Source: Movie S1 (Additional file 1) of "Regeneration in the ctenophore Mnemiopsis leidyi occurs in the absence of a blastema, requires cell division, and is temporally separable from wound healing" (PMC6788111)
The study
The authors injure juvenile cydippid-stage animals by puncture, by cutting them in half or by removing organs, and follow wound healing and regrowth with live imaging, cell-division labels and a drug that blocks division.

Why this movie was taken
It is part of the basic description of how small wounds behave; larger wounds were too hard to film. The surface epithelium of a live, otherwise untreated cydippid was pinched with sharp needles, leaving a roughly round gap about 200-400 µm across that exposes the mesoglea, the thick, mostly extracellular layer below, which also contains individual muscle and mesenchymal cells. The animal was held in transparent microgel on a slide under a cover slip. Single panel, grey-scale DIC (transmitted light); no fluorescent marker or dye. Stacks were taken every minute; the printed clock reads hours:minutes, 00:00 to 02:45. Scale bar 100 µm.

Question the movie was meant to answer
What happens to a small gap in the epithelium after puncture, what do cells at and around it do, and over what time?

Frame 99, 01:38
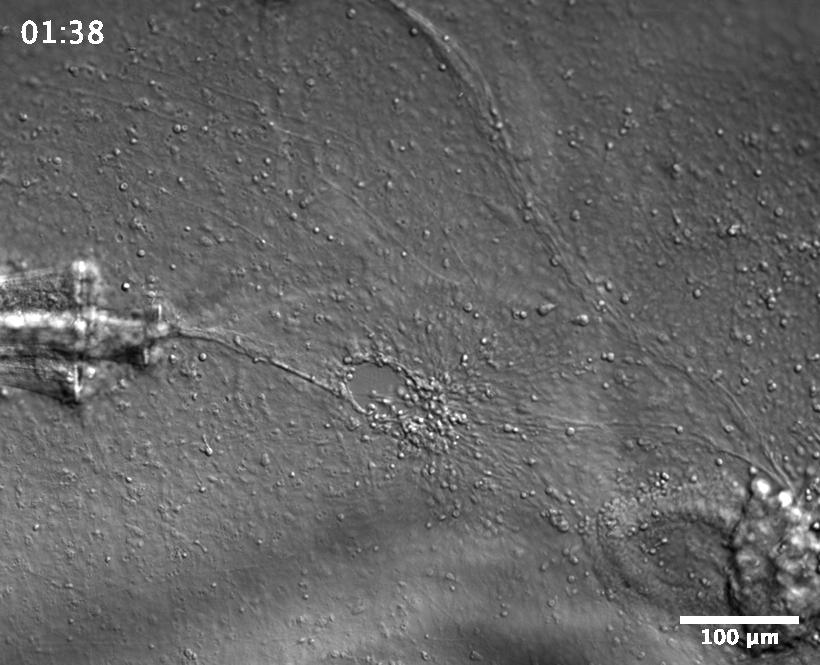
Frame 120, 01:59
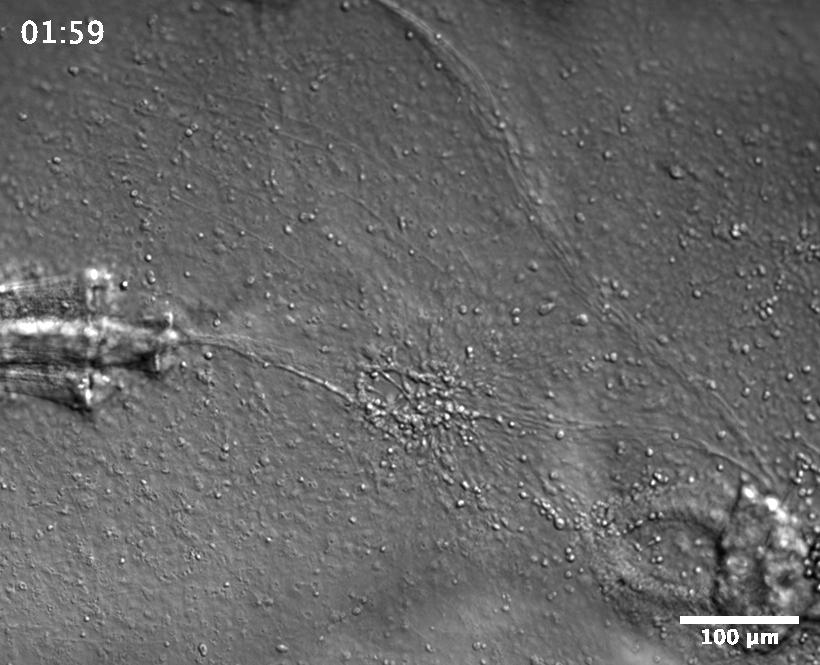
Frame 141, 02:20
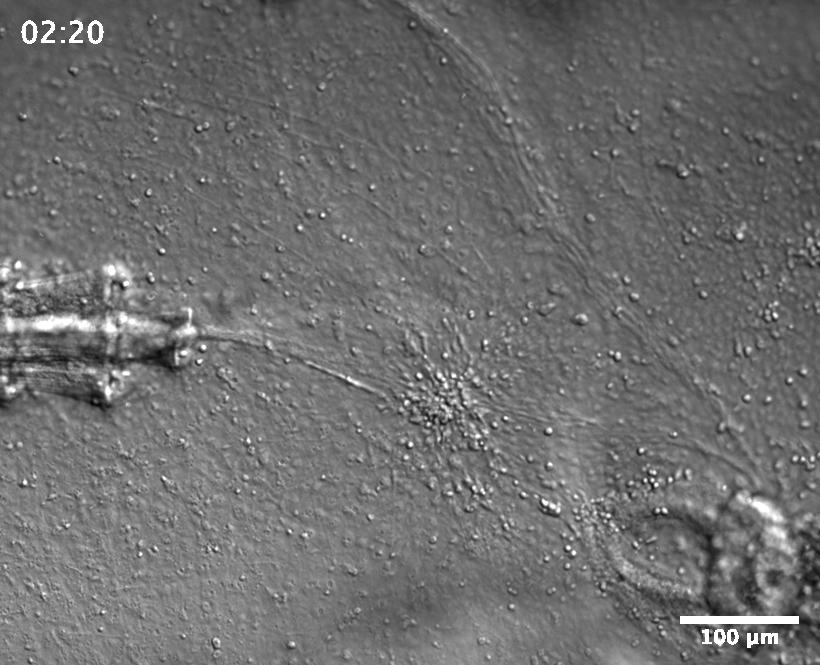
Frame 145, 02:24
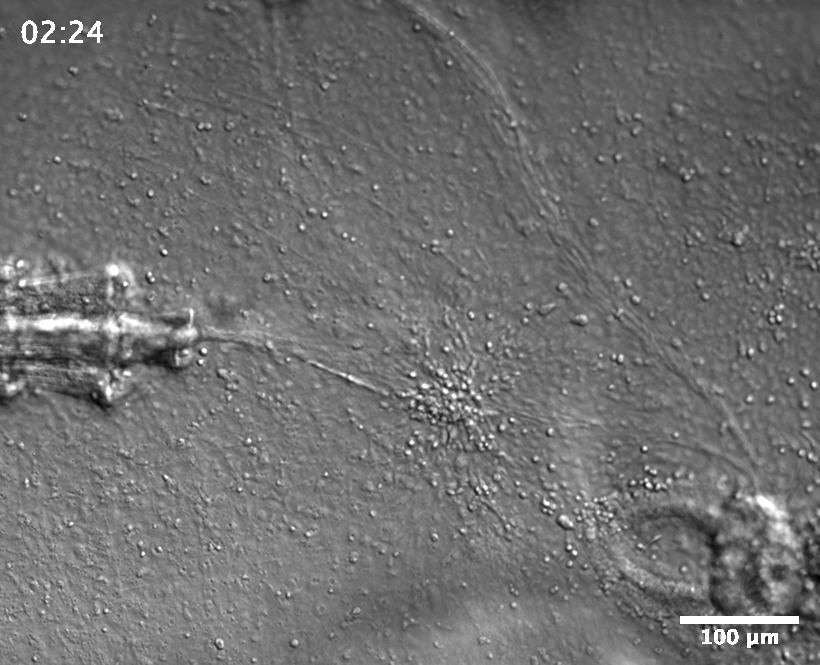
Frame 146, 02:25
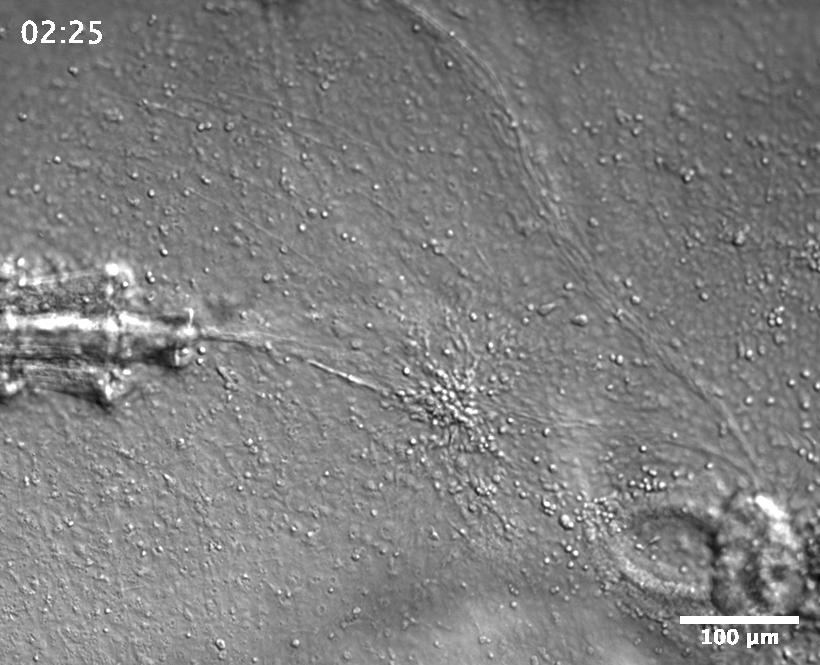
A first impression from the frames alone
The nearly sealed wound reopens with a smooth rim, closes again within minutes, and only later makes a lasting join. Frames: processes and rounded cells nearly fill the gap by 01:46. Bare mesoglea is back at 01:47-01:48, and at 01:53 the hole is nearly round, about 45 µm across and cleanly bordered. It is almost filled again by 01:57-01:59, and covered lastingly from about 02:10. The comb row's jump at 01:52 comes after the reopening, so it did not start it. Inference: bridging by slender processes and formation of a load-bearing junction are separate steps. The first bridges fail under tension stored in the gathered sheet, or under local muscle pull, while the rim stays able to close. The immediate return of a smooth circular edge suggests a continuous tense border persisted around or beneath the covering cells.

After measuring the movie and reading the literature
A nearly closed wound reopens, then closes lastingly
In one live comb jelly, a skin wound that had shrunk to about 20 µm widened again to nearly 50 µm, starting in the same minute that the surrounding skin stretched, and closed for good over the next quarter of an hour.

What caused the event cannot be tested in this file: there is one wound, one event, one-minute sampling, and no original stack or label. That the gap widened again can be measured.

A puncture in a ctenophore's skin shrinks for an hour and three quarters and then widens. Its open area falls from 1075 µm² at frame 103 to 395 at 107 (22 µm across), is 974 a minute later, 1772 at 112 (47 µm), 377 at 118 and 178 at 120. An automatic outline follows broadly the same course at lower values. Bare patches persist to about 02:06, then the site stays covered. "Nearly sealed" needs care: at 105-107 deep cells still show through an opening partly covered by rounded cells.

The first reader ruled out one body movement, the comb-row jump at 01:52, rightly; it is a contraction. But another falls in the opening step itself. Between 01:46 and 01:47 the sheet expanded by 2.4%, first among the last 86 frame pairs though only eighth of 165, and the comb row swung outward.

Stretch alone is not enough. The gap grew another 60% from 108 to 110 while the sheet relaxed slightly, and four larger earlier twitches raised the gap by only 1-14%. Gap change and strain are uncorrelated across frames 76-126. Tissue motion suggests two stages: broad outward movement at first, then movement concentrated near the rim as the far sheet returned. I read this, at about 55%, as a loose cover giving way under a modest stretch, followed by recoil. That partly supports the first reader's idea of bridges failing under tension or pull. No snapping bridge is resolved; prior tension with a coincidental movement (20%) and a projection effect (10%) remain.

The second closure is local: from 114 to 118 tissue near the rim moved inward 7.9 px, far tissue 1.0 px. A rim outline is seen throughout; a continuous tensile cable is not shown.

The paper does not mention the reopening. Its one figure of this wound steps from 01:32 to 02:00, and its model shows steady closure. In cultured keratinocytes, closing gaps fluctuate and open up when contractility is blocked; in Clytia, bridging and contraction are separable. The principle is therefore known. What is left is a single instance in a live ctenophore, for which ten searches found no precedent. Replicate wounds filmed every few seconds, moving against relaxed, would settle it.

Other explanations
1. Recoil from tension already held in the sheet, the stretch being coincidental (first reader's lead idea): about 20%. For: gap keeps growing as strain falls, near-rim recoil. Against: far sheet expands in the very same step. A local muscle pull, the reader's alternative, is not separable from this or from the best reading.
2. Purely passive stretch opening: about 7%. Against: 108->112 growth without strain, and weak opening in 4 larger twitches.
3. Active retraction or dispersal of the covering cells: about 8%. For: the rounded cells leave the right half at 108. Against: outward movement of surrounding tissue.
4. Projection or focus change only: about 10% as the whole cause. For: right half was abruptly covered at 103->104, stacks are unavailable, and part of the 107->108 gain may be uncovering of a hole that was there. Against: sharpness steady, near-rim tissue moves, and the gap exceeds its value at 103 (1772 against 1075 µm²).
5. Comb-row jump at 01:52: excluded as the opener by order and by sign (-3.0%).

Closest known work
Nearest: PMC4309897 (opened by keyword), keratinocyte gaps over non-adherent areas: closure is non-linear, the gap perimeter occasionally fluctuates and the purse-string is said to relax intermittently; blebbistatin makes a partly closed gap open up, and laser ablation relaxes its edge. Same: partly closed gaps can widen when the holding tension drops. Different: cultured sheet, hours, no body movement.
PMC5735930, Clytia (opened by keyword): lamellipodia meet and zipper, then myosin-dependent contraction; contact and consolidation are separable. No spontaneous reopening in the passages read.
PMC13329811, Clytia (opened by keyword): sheet tension pulls torn edges apart; bridging without contraction does not heal. No late reopening in the passages read.
PMC8228598 and PMC10876535, Mnemiopsis (opened by keyword): no reopening in the passages returned. PMC10620158 (opened by keyword): no match.
Left as new: one spontaneous reopening and lasting reclosure in a living ctenophore, starting with a body stretch. Ten searches found no ctenophore report.

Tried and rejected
Claim that earlier twitches nearly all spring back in one frame: counted, and only 6 of the 11 expansions above 1.8% before 107 reversed by 95% or more in the next frame; 1 reversed 68%, 1 37% and 3 (frames 1, 4, 7) kept expanding. The 107 step itself reversed 54%, so its duration is not unusual and that argument is dropped. Passive stretch as a full cause: dropped after a check. Strain-gap correlation null. Automatic areas from a check read too low; the large-gap radial outline hit its search limit and its correlation is discarded. Hand outlines carry operator error, not replicated. Fig 2D as the reopened hole: by eye it matches frames near 93-94, not 111. Duplicate frames and gross focus jump: not found.

